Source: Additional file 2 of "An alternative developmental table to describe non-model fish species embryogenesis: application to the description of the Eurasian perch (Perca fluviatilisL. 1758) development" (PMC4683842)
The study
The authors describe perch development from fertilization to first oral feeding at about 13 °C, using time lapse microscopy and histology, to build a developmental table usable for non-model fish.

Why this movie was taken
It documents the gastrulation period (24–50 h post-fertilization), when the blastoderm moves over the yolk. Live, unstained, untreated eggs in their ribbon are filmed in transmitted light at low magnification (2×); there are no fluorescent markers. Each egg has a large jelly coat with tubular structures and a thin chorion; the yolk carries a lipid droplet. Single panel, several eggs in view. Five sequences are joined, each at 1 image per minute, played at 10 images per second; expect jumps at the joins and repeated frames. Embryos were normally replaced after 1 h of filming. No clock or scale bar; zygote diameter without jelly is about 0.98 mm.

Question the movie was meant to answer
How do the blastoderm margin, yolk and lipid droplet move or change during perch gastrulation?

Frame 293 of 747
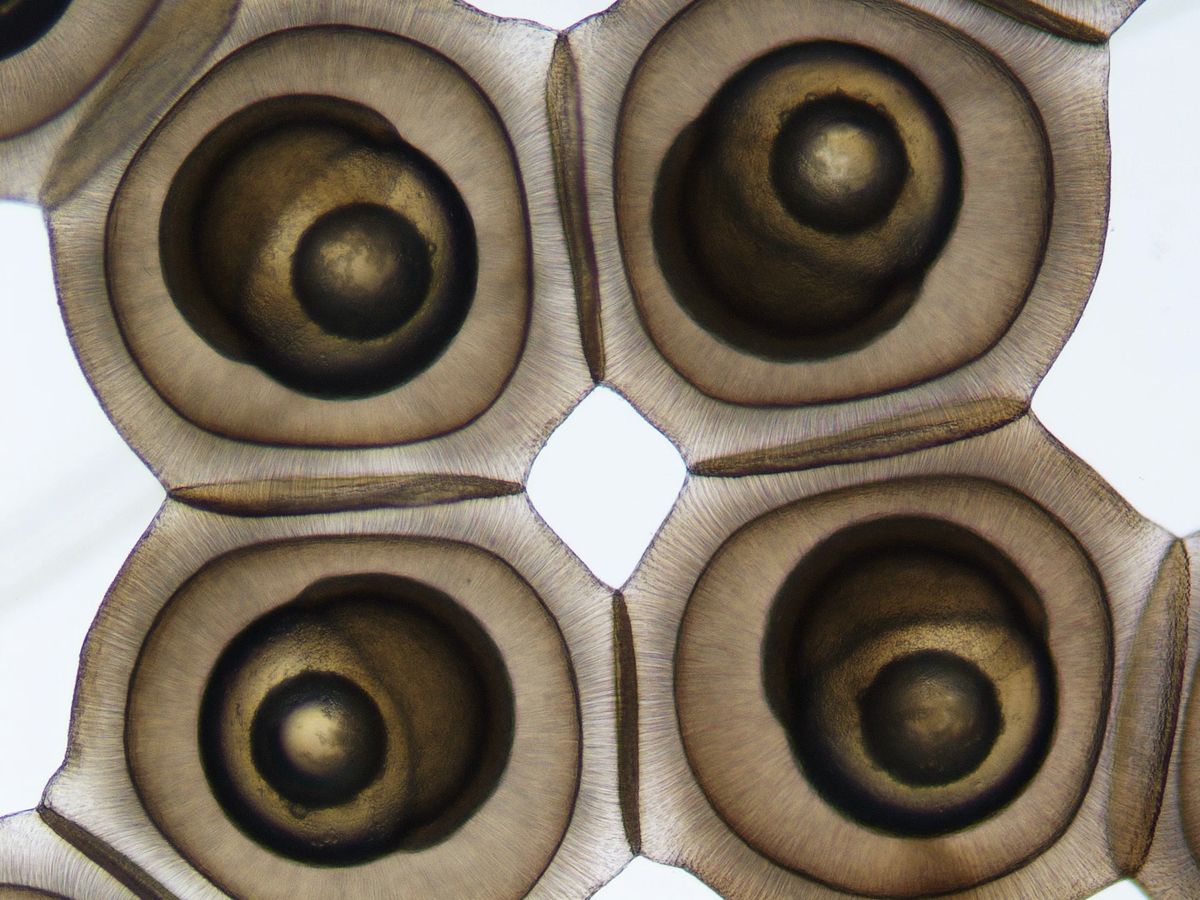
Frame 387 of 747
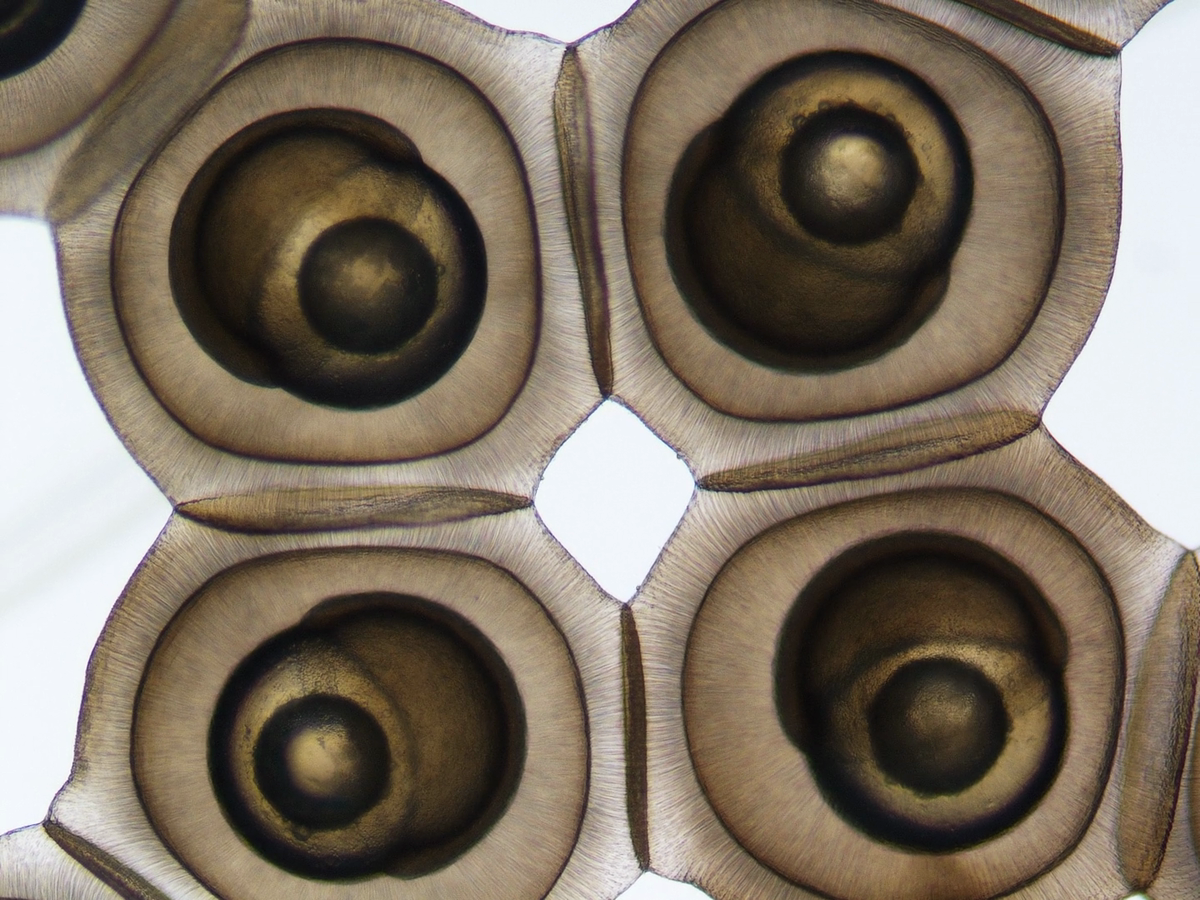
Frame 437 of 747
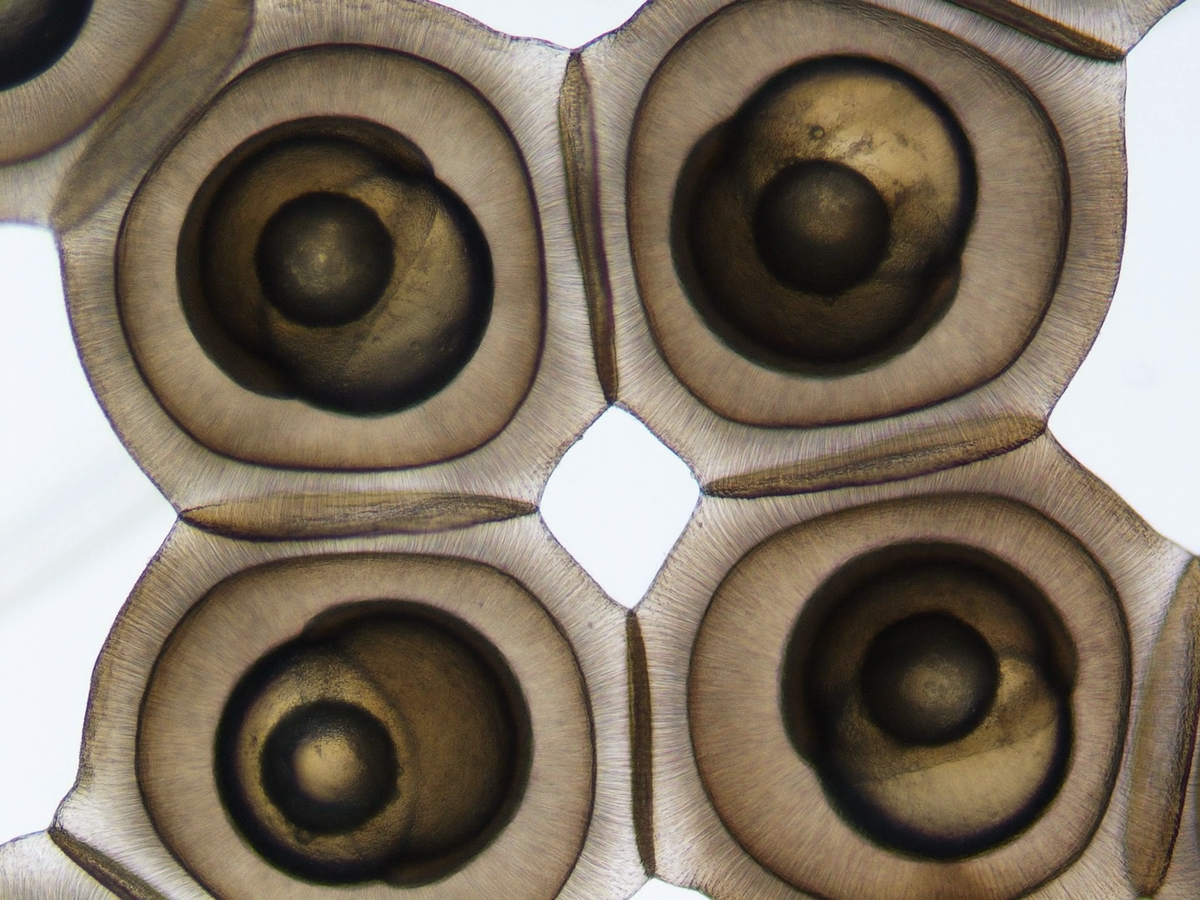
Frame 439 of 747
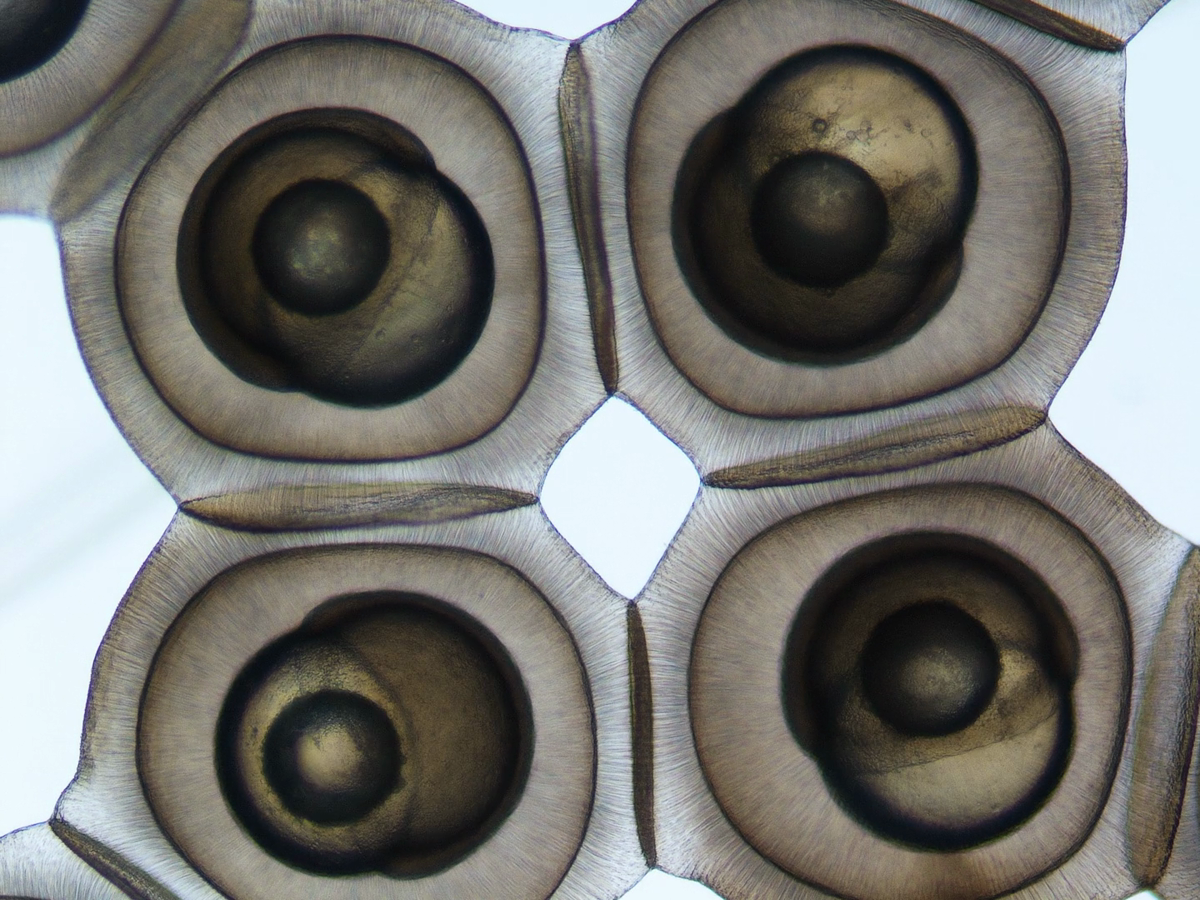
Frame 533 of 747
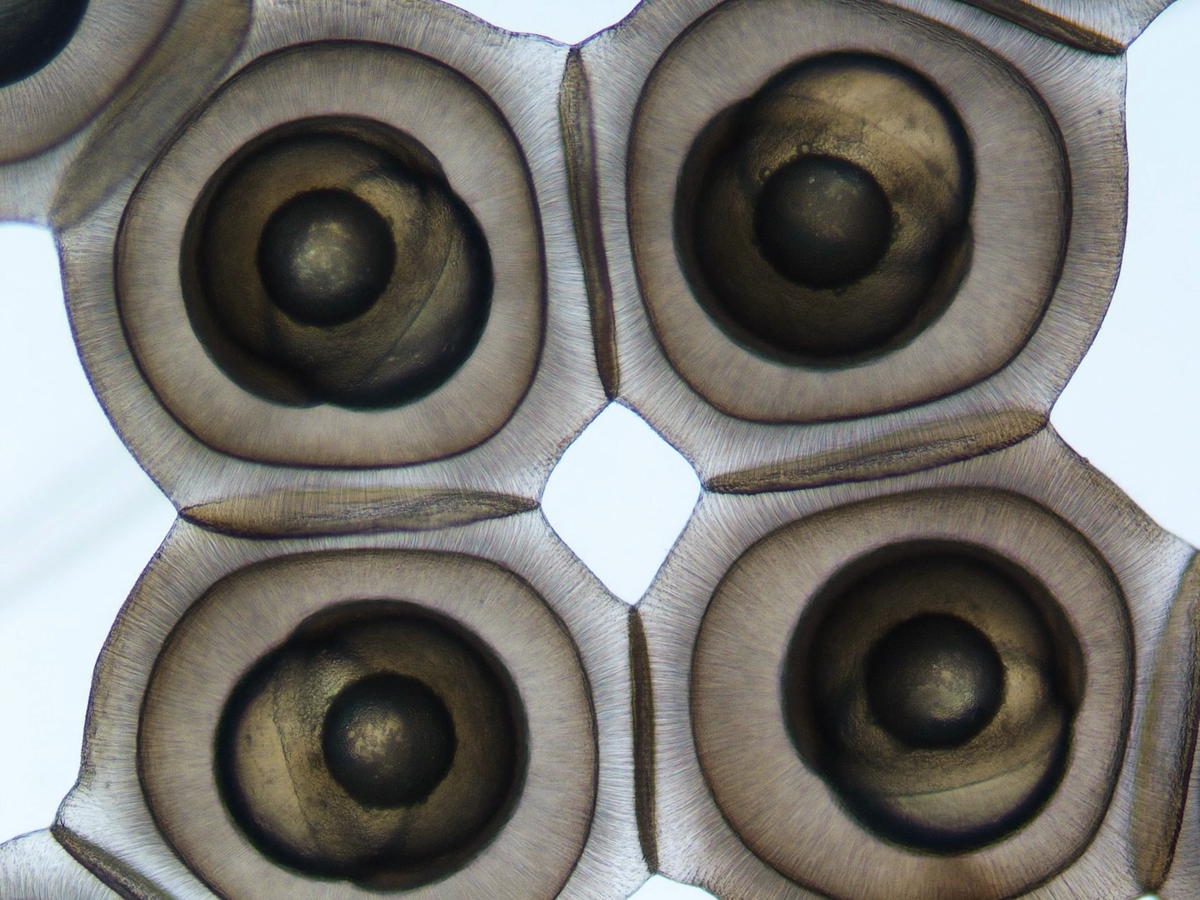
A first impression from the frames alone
Droplet release may be triggered when the leading layer passes the droplet's anchoring site. Before the slides the thin front lies alongside the droplet. Once the droplet leaves, a nearly straight edge is seen crossing the region it had covered or flanked (lower-right at 405, upper-left at 437, lower-left by about 491). The front had therefore reached the droplet's neighbourhood around the time of release. Inference: the advancing yolk syncytial layer or its cortical actomyosin may remodel the yolk surface cytoplasm and cut the droplet's tether. That would link epiboly to lipid position by release rather than by pushing. The coincidence is only approximate because the droplet hides the front beforehand.

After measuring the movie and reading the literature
Perch oil drop hops as epiboly passes
In four of four neighbouring perch eggs the large oil drop suddenly moves under the spreading embryo at about the time the embryo's thin leading edge draws level with it, but four eggs of one age cannot show that the edge sets the drop free.

The trigger proposed by the first reader could not be tested here, and the timing leans against its strict form. Arrested epiboly, unfertilized eggs and an actin label would be needed.

The perch egg carries one large oil droplet. During epiboly the embryo spreads over the yolk, preceded by a thin granular sheet that is probably the yolk syncytial layer (inferred).

What is seen. In 4 of 4 eggs the droplet leaves the vegetal yolk lobe and slides 53-67 pixels under the cap. Onsets are frames 393, 413, 415 and 449, and 10-90 % of the movement takes 14-22 frames. Eggs in one field move at different times, and two slides are clear of joins, so splicing is a poor explanation. The thin edge flanks the droplet beforehand and is seen within the old droplet outline afterwards.

How close is the coincidence? At release the edge is within about 15 pixels of the estimated contact point in 4 of 4 eggs, but it arrives 14-28 frames after release onset in three and 14-74 frames before it in one. My error is about 25 frames, so order is unresolved. Closeness is weak evidence: the releases span 56 frames, in which the edge moves only about 5-12 pixels, so release at a fixed age would look similar. Release order does follow droplet position and edge arrival, but n is four, two eggs nearly tie, and a droplet slipping through the germ-ring neck predicts the same.

Droplet position suggests the drive. It sits near the vegetal-lobe centre before and at the cap centre after. In an upright microscope those are high points, so buoyancy is likely but inferred; hake droplets do rise freely in yolk. Three of four droplets were displaced 14-21 pixels vegetally before release, and material stays behind in two eggs, which argues for some holding.

Does release free the front? The front is faster during the slide on 8 of 8 flanks, but a lasting speed-up is clear in only one egg and absent in upper-left. The surface behind the front also speeds up on 8 of 8 flanks and ahead of it on 6 of 8, so part is a shared shift.

The source paper already reports "a very fast covering of the oil droplet as if tensions were accumulated" and links it to slowed epiboly; Fig. 3g-h shows before and after. What the pixels add, for these four eggs, is that the droplet does most of the moving. Cause and mechanism are untested.

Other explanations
(1) The reader's trigger: the thin front cuts a tether at the contact site (about 20 %). FOR: front within about 15 px of the estimated contact in 4 of 4; release order LR<UR<UL<LL follows droplet offset and front arrival (UR and UL only 2 frames apart). AGAINST: release starts before arrival in 3 of 4 and after in 1 of 4; the front had flanked the droplet for 100 or more frames in 2 of 4; no tether is visible and the sheet's identity is not shown. Missing test: arrested epiboly, unfertilized eggs, actin label.

(2) Fixed age or global change, coincidence incidental (about 25 %). FOR: all four onsets fall within 56 frames, in which the front moves only about 5-12 px, so same-age eggs would look this close anyway. AGAINST: the ordering by droplet position (n=4).

(3) The droplet obstructs the front and its release frees it (compatible with the best explanation). FOR: faster front during the slide on 8 of 8 flanks; in LL the slow-down (0.06-0.08 in frames 393-435) ends only at its own release, while LR had sped up earlier. AGAINST: lasting speed-up clear in only 1 of 4; none in UL; surface behind (8 of 8) and ahead (6 of 8) moves too; after-windows in three eggs follow the 439 join.

(4) Disturbance or splice (under 5 %): releases are staggered in one field; LR and LL are away from any join.

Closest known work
Nearest: PMC4683842 (opened; the source). Same: sudden event at the droplet during epiboly, read as release of tension. What is left as new: in 4 of 4 eggs the droplet, not the margin, makes most of the move, with timing relative to the thin front measured.
PMC10959951 (opened; hake). Same: a droplet free in the yolk rises, and a yolk-syncytial-layer-derived cover attaches to it. Differs: after epiboly, and capture rather than release.
PMC8585776 (opened; zebrafish). Same: yolk membrane is removed at the external yolk syncytial layer ahead of the margin, a possible remodelling mechanism. Differs: no oil droplet in the passages read.
PMC12912265 (abstract only): actomyosin flow and macropinocytosis in the zebrafish yolk cell.
Walleye and logperch descriptions cited by the source (refs 8, 45; embryo rotation during droplet covering) were not opened.

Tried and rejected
My earlier claim that the front stays faster after release in 4 of 4 eggs did not survive a check: clear in 1 of 4 (LL), one flank in UR, slight in LR, none in UL; shared surface motion explains part of the step. First vegetal-lobe circle fits had poor residuals and were replaced by; the LR cap fit at frame 445 failed there, so a check is used. First front traces lost the edge and were replaced by flank kymographs; traces use hand-set priors. The UR left flank is ambiguous between two dark lines. The LR lobe is cut by the frame edge, so two radii were tried (arrival 319 or 379). Droplet offset in the cleavage movie: 1 of 6 fits sound, not used as proof. Ten searches returned no percid paper on droplet release; older percid descriptions are not in the open set.

